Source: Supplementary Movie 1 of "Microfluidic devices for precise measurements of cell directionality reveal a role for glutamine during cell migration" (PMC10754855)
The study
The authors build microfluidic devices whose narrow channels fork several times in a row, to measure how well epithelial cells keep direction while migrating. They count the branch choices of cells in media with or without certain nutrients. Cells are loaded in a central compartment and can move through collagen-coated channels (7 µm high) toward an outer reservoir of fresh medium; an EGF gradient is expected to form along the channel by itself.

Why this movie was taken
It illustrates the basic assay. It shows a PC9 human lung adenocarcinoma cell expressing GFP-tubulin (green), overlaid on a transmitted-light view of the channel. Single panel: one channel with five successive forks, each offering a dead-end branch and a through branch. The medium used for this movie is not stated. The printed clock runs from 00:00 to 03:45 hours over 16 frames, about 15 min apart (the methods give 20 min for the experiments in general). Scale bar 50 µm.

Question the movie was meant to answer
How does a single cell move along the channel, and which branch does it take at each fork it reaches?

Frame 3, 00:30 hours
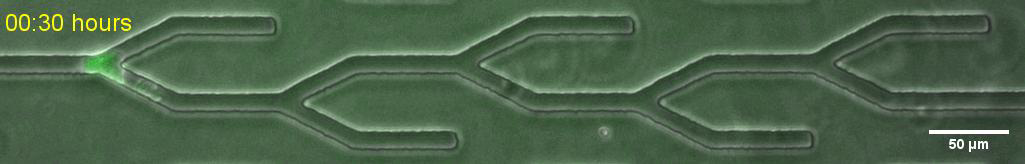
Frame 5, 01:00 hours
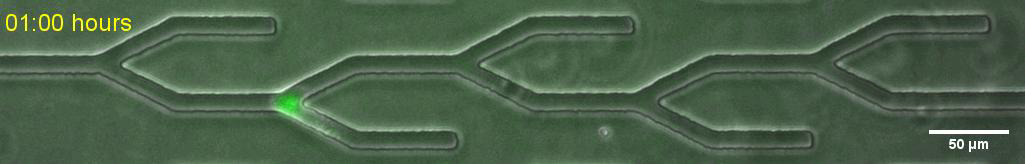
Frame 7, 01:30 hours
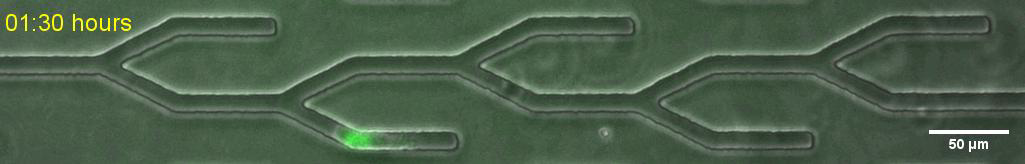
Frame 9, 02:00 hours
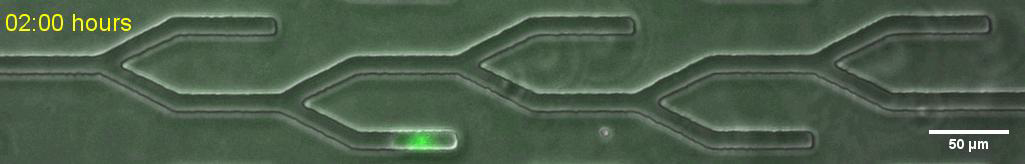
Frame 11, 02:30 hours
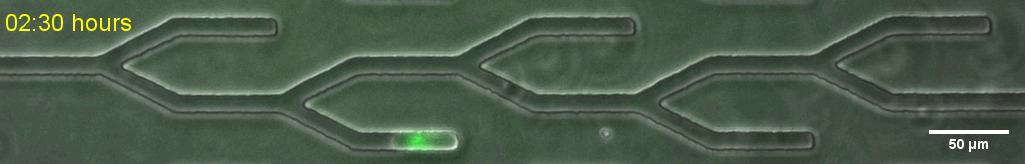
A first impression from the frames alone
Body speed drops in one step on entering the dead end, then holds a plateau until wall contact, as expected for a leaky piston. Seen: rough positions of the GFP-tubulin body give about 68 and 56 µm per frame from frame 3 to 5. The steps are then about 27, 21 and 23 µm (frames 5-8) and about 16 µm once the front is at the wall. The speed halves in one interval and does not fall further as the space ahead shrinks. My earlier note took this missing further slowing as evidence against hydraulic resistance. That argument was weak: water displaced in a sealed branch must pass around or through the cell, so the resistance depends mainly on cell length and gap size, not on the column left ahead. Inference: a step to a plateau when the cell plugs the blind branch fits a leak-limited piston. A front gradually depleting EGF would more naturally give a progressive change. Ordinary speed variation, or the end of a migratory burst, also fits one cell.

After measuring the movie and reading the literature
Cell slows entering a dead end; cause untestable
One lung cancer cell (1 of 1) moved two to three times more slowly in a blind side-channel than just before it, but its front had moved just as slowly earlier in the open channel, so nothing here shows that trapped water was the brake.

What cannot be tested comes first: one movie, one cell, one dead-end entry. No matched open arm, tracer or vent exists, so the cause of slowing is open.

The claim is that a PC9 cell's speed halves in one step on entering a blind arm, then holds, as a leaking piston would.

The slowing is seen. The GFP body moves 41, 70 and 55 µm per frame up to the second fork, then 29, 20, 24 and 16 µm, then stops. This far exceeds the parked cell's jitter of about 1-3 µm, and drift and threshold choice do not produce it.

The step shape is only partly there. The rear looks like a step (70, 58, 26, 20, 25 µm). The front slows over several intervals (74, 45, 30, 18 µm); its next step, about 23 µm, is cut short by the wall, which it touches in frame 8. With five intervals, step and decay fit the body about equally; the front favours decay.

The baseline speaks against a special brake. In the open inlet, between frames 1 and 2, the same cell's front advanced only about 20 µm (8-22 µm depending on threshold), no faster than in the blind arm. The paper's typical transit, about 8 h for 600 µm, is about 19 µm per 15 min, and the through-going cell of Fig. 1A covers very roughly 13-42 µm per 15 min by eye. The burst in between is the unusual part. Against my reading, the slowdown does coincide with blind-arm entry, and the cell crossed the first fork and bend on the open side without slowing. Channel width is the same throughout, about 10 µm.

The proposed test between mechanisms does not work. A blind branch has no sink, so the EGF slope can vanish on entry as abruptly as a plug forms (inference; sizes). Pressure ahead of a leaking cell depends on the cube of a gap nobody measured: tens of pascals at 100 nm, kilopascals at 20 nm. Water did escape, because the front reached the wall; that does not show that escape limited speed. In the nearest paper opened, neutrophils push fluid in 5x5 µm channels but are largely bypassed in 10x5 µm ones.

The source calls the cell temporarily trapped and stops counting cells after a dead-end choice. None of its figures plots speed.

Verdict: slowing confirmed in 1 of 1 cell, 'one step then plateau' only partly, piston not supported. Re-tracking the authors' many dead-end cells against through-going cells would settle whether blind arms slow cells.

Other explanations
1. Leaky piston. About 10%. For: the cell appears to fill the channel; the branch is blind; the rear steps down and holds; the front reaches the wall, so water left past or through the cell or into the PDMS. Against: the front had the same speed in the open inlet; the front slows over several intervals; no gap, flow or pressure is visible. A slit estimate for a 60 µm plug with assumed gaps and an 8 µm width (measured about 10 µm, a check, which changes little) gives 27 Pa at 100 nm, 217 Pa at 50 nm, 3.4 kPa at 20 nm: negligible or strong. Same-lab neutrophils push fluid in 5x5 µm channels but are largely bypassed in 10x5 µm; here it is 7 µm high by about 10 µm wide, though PC9 cells are larger.
2. Loss of the EGF gradient in the blind branch. About 15%. For: without a sink at the end a blind branch has almost no steady gradient, so the cue could be lost on entry; at 1 ng/mL it holds only about 600-700 EGF molecules with a diffusion time near 1 min (nominal sizes). So EGF loss need not look gradual, contrary to the reader. Against: EGF not imaged; same internal-control objection.
3. Bend or fork geometry. About 4%. Against: no slowing at fork 1; equal widths.
4. Measurement or time-stamp artefact. Below 3%: checks clean; one unequal interval cannot be excluded.

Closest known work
Nearest opened: PMC7220926 (passages), same senior author. Neutrophils in forked channels push fluid ahead in 3x5 and 5x5 µm channels but not 10x5 µm, alter attractant gradients there, and favour low-resistance branches. Same: cell as imperfect plug, fork choice. Differs: neutrophils; no dead-end slowing in what I read. Left as new: only one epithelial cell's speed trace in a blind arm, without a control.
PMC11495937 (passages): tightly confined tumour cells respond to fluid force; channel hydraulic resistance grows with length. Differs: imposed pressure, no dead end found.
PMC9561764 (passages): hydraulic resistance affects direction and speed; cells faster in viscous medium on 2D substrates. Differs: not blind channels.
PMC5789854 (passages): neutrophil mazes, average speed. Differs: no dead-end speed analysis found.
PMC4992739, PMC4794234 (listing only): cells deplete their own attractant.
Prentice-Mott 2013, Moreau 2019, Zhao 2019, Scherber 2012: recalled leads, not returned by searches, untested.

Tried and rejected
Drift and duplicate frames: clean. Threshold sweep: small effect from frame 2 on; in frame 1 it matters, so the open-lane step is given as a range. Step, line and exponential fits: no shape wins for all three markers, n=5. Narrower blind channel as cause: rejected, widths equal. Bend as cause: not seen at fork 1. Reading a pressure from speed: rejected, inverse cube of an unmeasured gap. Step versus gradual to separate water from EGF: rejected. Searches for dead-end slowing: no direct match.

